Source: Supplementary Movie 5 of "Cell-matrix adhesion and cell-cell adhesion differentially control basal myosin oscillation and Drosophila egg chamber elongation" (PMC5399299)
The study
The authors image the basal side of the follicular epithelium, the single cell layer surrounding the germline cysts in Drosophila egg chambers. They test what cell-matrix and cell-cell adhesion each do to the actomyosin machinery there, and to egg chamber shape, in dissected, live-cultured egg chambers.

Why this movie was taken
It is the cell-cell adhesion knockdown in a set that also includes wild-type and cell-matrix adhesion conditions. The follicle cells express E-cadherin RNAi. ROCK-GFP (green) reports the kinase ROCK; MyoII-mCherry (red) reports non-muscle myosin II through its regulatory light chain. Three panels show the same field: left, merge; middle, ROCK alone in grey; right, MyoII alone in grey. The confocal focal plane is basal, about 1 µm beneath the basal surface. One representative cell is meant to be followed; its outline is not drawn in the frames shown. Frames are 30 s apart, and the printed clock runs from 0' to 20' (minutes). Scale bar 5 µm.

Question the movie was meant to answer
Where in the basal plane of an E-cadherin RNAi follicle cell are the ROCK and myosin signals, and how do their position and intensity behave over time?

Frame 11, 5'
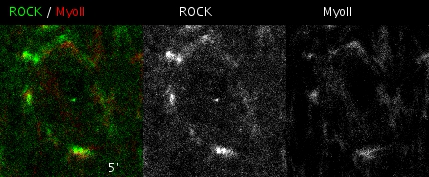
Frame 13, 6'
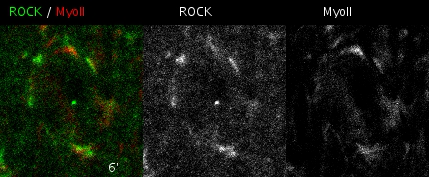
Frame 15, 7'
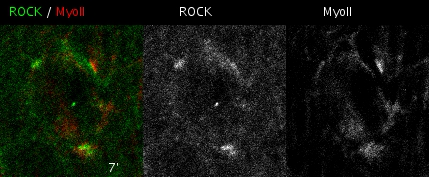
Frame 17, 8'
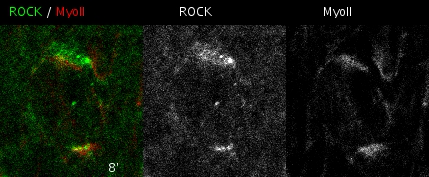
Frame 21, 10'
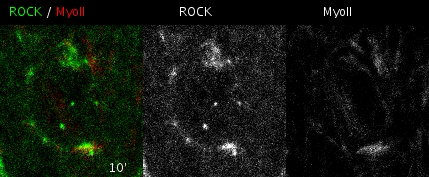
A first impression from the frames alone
One end of the cell appears to step inward by about 1.5 µm, and a ROCK-rich pad fills the strip behind it. Seen: the apex of the myosin arch lies farthest from the centre at 4.5-5.5', is deeper by 6', and reaches a new position by 8-8.5'. By eye against the scale bar this is roughly 1.5 µm inward. The centre-facing arch then reappears near the new position in every pulse until about 15.5'. The far-end focus and the central ROCK punctum barely move over the same interval, so whole-field drift is unlikely. The vacated strip fills with the large granular ROCK patch of 8-10', and from 10.5' a second, outer myosin arc appears close to where the first arch lay. The notes treat these as pulses at one site and do not describe a displacement. Inference: the followed cell may shorten along the fibre axis in one ratchet-like step, with a neighbour's edge or this cell's own retracting margin occupying the strip. Alternatively, two fixed apposed borders may light up at different times and give a false impression of movement. Weak E-cadherin coupling would make real border slippage plausible.

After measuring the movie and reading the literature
Myosin arc slides inward at one cell end
In the one ovary follicle cell filmed with reduced E-cadherin, a myosin arc at one end slid about 1.8 µm toward the cell centre over roughly three minutes while nearby tissue also shifted, but with no membrane marker the arc cannot be shown to be the cell's edge.

The decisive test, a membrane marker showing who owns each arc, cannot be run on this movie. What follows is one step at one end of one cell.

The first reader saw the myosin arc at one end of an E-cadherin RNAi follicle cell step toward the centre. The pixels confirm it: the fitted arc goes from 43-45 px at 4.5-5.5' through 49.5 at 6' and 55.4 at 7' to 62-63 px at 8-8.5', about 1.8-2.1 µm (scale; fits). At 6' a single moving peak fits far better than two fixed arcs (R2 0.98 v 0.13). At 6.5' the fit is poor, and at 5.5' and 7.5' fixed arcs do almost as well. The arc then stays near 60 px until about 15.5'.

The surroundings are not still. Over the same four minutes upper and side neighbour patches move 1-8 px in the same direction, the arc 13-14 px, and the bottom hardly at all. The arc's own excess is about 0.5-1.3 µm. The strip behind it was not created by the step: myosin and ROCK already lay at 33-37 px beforehand, two arcs are visible together at 6-7' and 10.5-11.5', and the outer arc later moves in and closes the strip by about 18.5'. "Ratchet" is not supported; a transient separation is the most that can be said.

The likeliest account is ordinary basal contraction. In normal follicle cells, myosin pulses precede basal area reduction, and ROCK flows inward from the junction before myosin. Inward flow from a nearly stationary border is the main rival; the authors' own 3-min outline, with its apex near the outer arc, favours it. The arc's persistence, and ROCK peaking after the arc arrives, argue against flow alone. Against contraction, the central punctum moves 4 px where uniform shortening predicts 7, and later relaxes while the arc does not.

No other E-cadherin RNAi movie exists, so repetition is untested. None of four related movies shows two arcs around a ROCK pad, but wild-type myosin edges wander 1-1.8 µm and E-cadherin borders also move, so the size of the step is not special to the knockdown.

The paper prints this cell at 0, 3, 6 and 9 min. The deeper arc is visible there, but the text discusses only localisation, intensity and oscillation. Six searches and five opened papers, the source included, gave no report of two basal arcs separating around a ROCK patch after E-cadherin loss. This is a weak lead, not a result.

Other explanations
1. Inward ROCK/myosin flow from a nearly stationary border (about 30%). For: ROCK lies outside the myosin arc at 4-5'; an outer arc near 33-40 px exists before and during the step; the authors' 3' outline has its apex near 39 px by eye, close to that outer arc. Such flow is published in normal follicle cells. Against: the inner arc stays near 60 px for several minutes, and ROCK mass peaks after the arc arrives, whereas published ROCK leads myosin by about 1 min.
2. Change of focal depth or tilt (about 10%). For: only upper and right tissue shifts, fibres look clearer later, no z-data. Against: smooth movement; by eye (not measured) puncta and far focus stay sharp.
3. Two fixed borders lighting in turn (about 8%). For: two arcs coexist at 6-7' and from 9.5'; faint signal at 54-60 px at 3.5-4'. Against: single sharp peak at 49.5 px at 6'.
4. Whole-field drift (about 2%). Against: bottom moves 0 to -2 px while the arc moves 13 px.

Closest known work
Nearest: PMC5865161 (opened, passages): in normal follicle cells myosin pulses precede basal area reduction by about 1 min, and ROCK starts at the basal junction and flows inward ahead of myosin. Same: inward movement and contraction, ROCK at the border. Different: normal E-cadherin, medial myosin, periodic. Left as new: only the coexisting two arcs with a ROCK patch between them, in one E-cadherin RNAi cell.
PMC7263567 (opened, passages): integrin-mutant follicle cells have actin-rich protrusions whose area rises with myosin while the basal surface contracts. Different: integrin loss, membrane marker.
PMC11001887 (opened, passages): later-stage basal pulses with ruffles enlarge then stabilise basal area; pre-wave pulses reduce area. Different: expansion, normal E-cadherin.
PMC5589913 (abstract only): Rab35 ratchet in embryo apical contraction.
PMC4759631 (opened, passages): phosphatase control of basal oscillation; no match to this event in passages read.

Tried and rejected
Whole-field phase correlation suggested drift, but regional correlation confined it to the upper and side parts. The fixed-two-arc fit failed at 6' and 7' but not at 5.5', 7.5' or 9.5-11'. The uniform-shortening prediction was not well met, 7 px v 4 px. V-tip tracking was too noisy. Outer-edge tracking in integrin RNAi was unreliable. Wild-type E-cadherin border-to-border lengths vary by 15-37%, but refocus-like jumps near 8' and 16' contaminate them, so they neither establish nor exclude a 20% shortening as normal. LARIAT border tracking jumps after about 16', hence the wide 1.5-3 µm range.

